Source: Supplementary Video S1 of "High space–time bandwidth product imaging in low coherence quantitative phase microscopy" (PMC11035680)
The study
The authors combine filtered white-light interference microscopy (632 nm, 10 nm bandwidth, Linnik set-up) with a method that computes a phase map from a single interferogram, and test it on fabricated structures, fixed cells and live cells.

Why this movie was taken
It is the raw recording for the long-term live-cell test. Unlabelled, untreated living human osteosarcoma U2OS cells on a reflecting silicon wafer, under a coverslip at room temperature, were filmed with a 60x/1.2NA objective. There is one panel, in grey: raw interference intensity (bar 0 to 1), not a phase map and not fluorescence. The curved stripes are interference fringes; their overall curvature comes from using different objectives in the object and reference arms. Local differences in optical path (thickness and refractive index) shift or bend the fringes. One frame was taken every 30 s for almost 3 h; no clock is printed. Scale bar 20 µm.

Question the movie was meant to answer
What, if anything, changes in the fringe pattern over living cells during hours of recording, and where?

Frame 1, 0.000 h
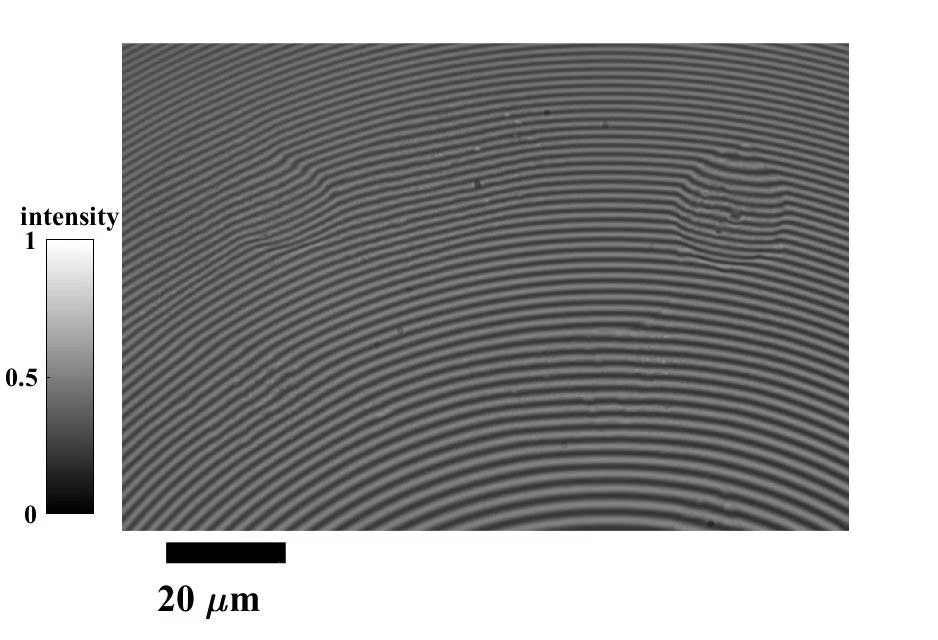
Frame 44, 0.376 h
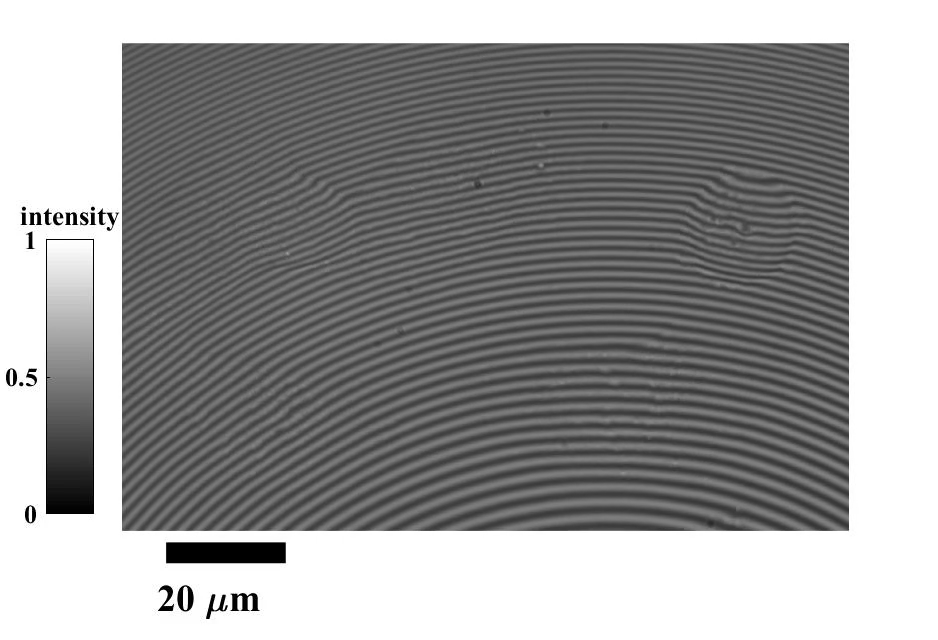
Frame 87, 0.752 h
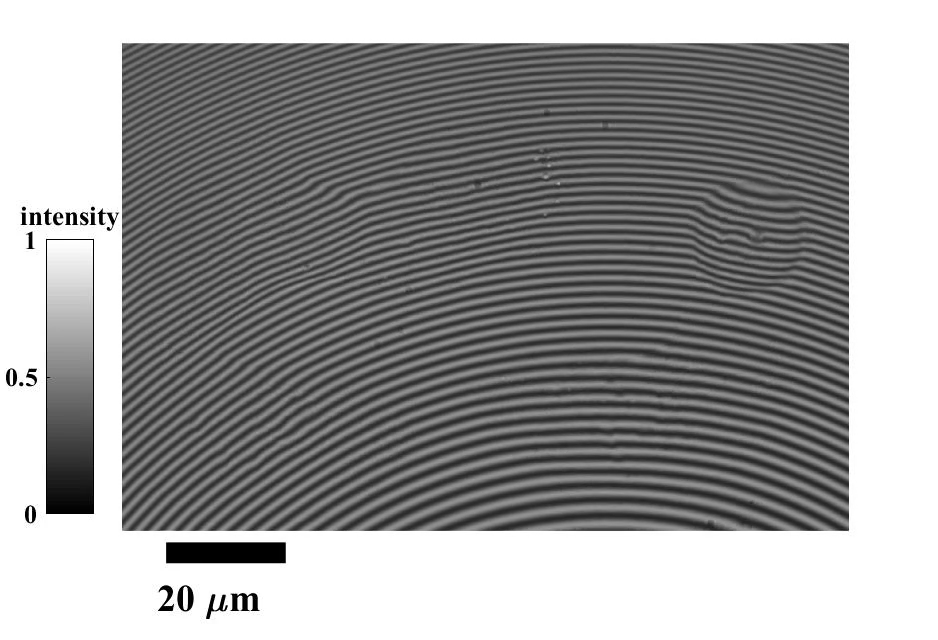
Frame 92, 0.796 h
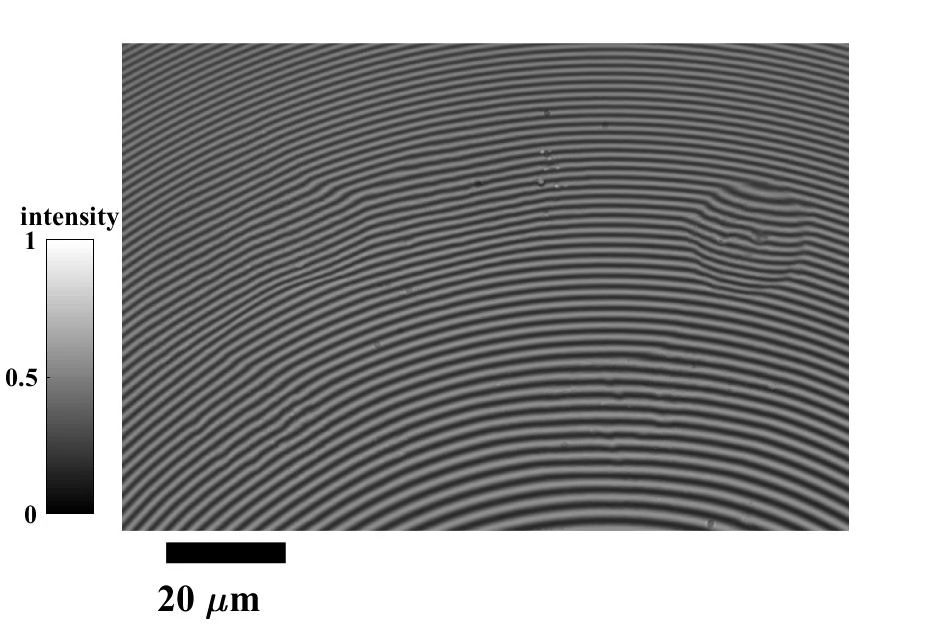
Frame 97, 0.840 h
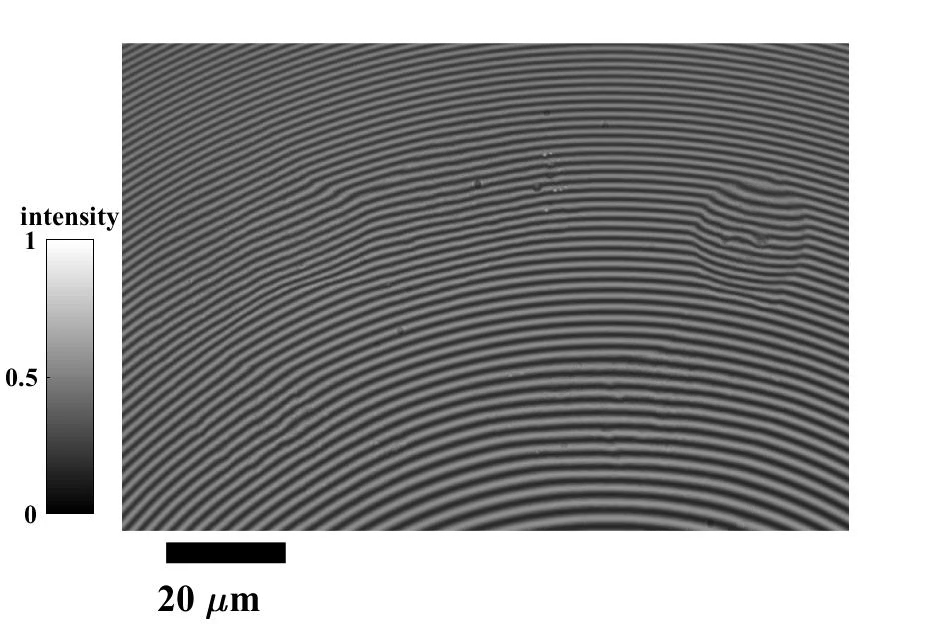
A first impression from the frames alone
Two round cells of similar phase height take different courses: one flattens by about 40% at constant cluster mass, the other blebs for 3 h without spreading. Seen: fringe bending weakens and spreads over the left-hand cells, while the isolated cell keeps steep, dense bending. My phase notes give a peak falling from about 6.2 to 3.55 rad in the second rounded cell, with cluster total phase within about 1% and footprint growing from about 2030 to 2320 µm². The isolated cell keeps its 16 µm mid-height width. Known: phase integrated over area reports dry mass, so lower peak at equal total means redistribution. Inference: the second rounded cell passes into adhesive spreading, perhaps helped by its neighbours, while the isolated cell stays in a contractile or poorly attached state. Both share the same wafer, medium and room temperature, so a local or cell-intrinsic switch is likely. Stress or death of the isolated cell is not excluded.

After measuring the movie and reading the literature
One round cell flattens, another keeps blebbing
In one three-hour film of cells on a silicon chip, one rounded cancer cell touching its neighbours steadily flattened with little or no measurable loss of material, while one lone rounded cell stayed round and kept pushing out short-lived blebs.

What cannot be tested comes first: this is one recording, with one flattening cell and one lone round cell, and no marker for adhesion, DNA or viability. Nothing here shows why the two differ.

What is seen holds up. I rebuilt the phase map from the raw fringes by a separate method and got nearly the authors' picture (r = 0.98 in frame 1), then removed the shared drift. A steep round mound in the left group falls from 6.3 to 3.7 rad, or 41%. It falls from the first frame and is halfway at about an hour. The fall is 41-44% under eight background settings.

Mound plus the lobe it touches grow from 738 to 1049 µm² while their summed phase goes from 1972 to 2018 rad µm². Phase summed over area reports dry mass (established knowledge). A fixed box instead gives a loss of 4-6%, so mass is kept to about 5%, not to the 1% first claimed. The old footprint gives up 676 rad µm² and new ground gains 606. The right neighbour keeps its mass and area and loses only 7% in height, which argues against a focus error.

The lone round cell keeps its phase sum within 1.4%, and its half-height width stays near 15 µm. It makes outward bumps throughout, 102 above 1.2 µm against none inward, most lasting 1 to 1.5 min. It is not quite steady: its thin outline grows 14% and large blebs become commoner, 13 then 37 by halves. It is not plainly dead, but early apoptosis, stress, delayed mitosis and poor attachment all remain open.

The interpretation is only partly supported. Spreading or relaxation of a rounded cell is the best reading. Adhesion is inferred. Mound and lobe may be two cells or one; if one, the supposed helper is part of the same cell. Help from neighbours rests on one cell for each outcome, with different starting heights.

The authors plot this event in Fig. 6, but the passages read do not mention it; Fig. 2 shows a different sample. S2 exaggerates the fall because its background sinks locally, and it is the same recording, not a repeat.

Mass rearrangement in spreading cells is known; PMC7463699 is the nearest paper opened. Respreading after rounding and blebbing before death are known too. What is left is a clean single example of ordinary behaviour. The next test is many round cells scored for contact, with DNA, adhesion and viability markers.

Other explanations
1. Reconstruction or background artefact, <2%: two reconstructions agree, and the fall survives eight background settings while the other cells stay nearly constant in height.
2. Drift, defocus or edge truncation, <3%: two distant cells share the drift, and the right cell and isolated cell keep their integrals to 1-3%.
3. Real mass loss, about 5%: loss above about 5% is not seen; a smaller loss is not excluded by the fixed box. Pure swelling would not move mass outside the old footprint; volume itself was not measured.
4. Passive sliding of a piled-up cell or stretching by neighbours, about 15%: mound and lobe thin together.
5. Isolated cell ruptured or inert from the start, <10%: integral kept, blebs turn over. Early apoptosis, cold or light stress, delayed mitosis or poor attachment are not separable; the rise in large blebs fits growing stress but does not prove it.
6. Neighbour contact as cause: cannot be told.

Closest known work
Nearest opened: PMC7463699 (passages), quantitative phase imaging of dry-mass distribution in spreading Rat2 fibroblasts. Same: mass rearranged as cells spread. Different: cell type, FAK/Rack1 depletion, no round cell beside it. Left as new: only a time course in one U2OS cell on silicon at room temperature, next to one round cell that does not spread.
PMC7614879 (passages): daughter cells respread after mitosis. Different: MCF10A, no mass; our movie shows no division.
PMC10165398 (passages): interphase HeLa cells round on partial detachment at 22 °C, stay viable and can respread.
PMC6994697 (passages): phase imaging of death, with rounded, dense, blebbing cells before rupture and mass falling around death. The lone cell resembles only the pre-rupture state.
PMC10104879 and PMC4807848: openings of abstracts only, not opened; mitotic cell-cell adhesion through integrins, and surface stored in bleb-like protrusions.

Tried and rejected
Splitting mound from lobe by watershed: depends on method, so only their sum is used. Including the lower-left cell: cut by the frame edge, border shifts. Raw S2 colours as heights: background drifts. Constant-only background: gives a false 8-10% gain in the isolated cell. First bleb count of 151: kept only as a rough figure; 102 after removing static outline, with an inward control of 0. A drift tracker failed on a software error; centroids used. An all-frames run ended without results; every fourth frame used. Frame-offset test of S1 against S2: uninformative. Division during the movie: none seen.

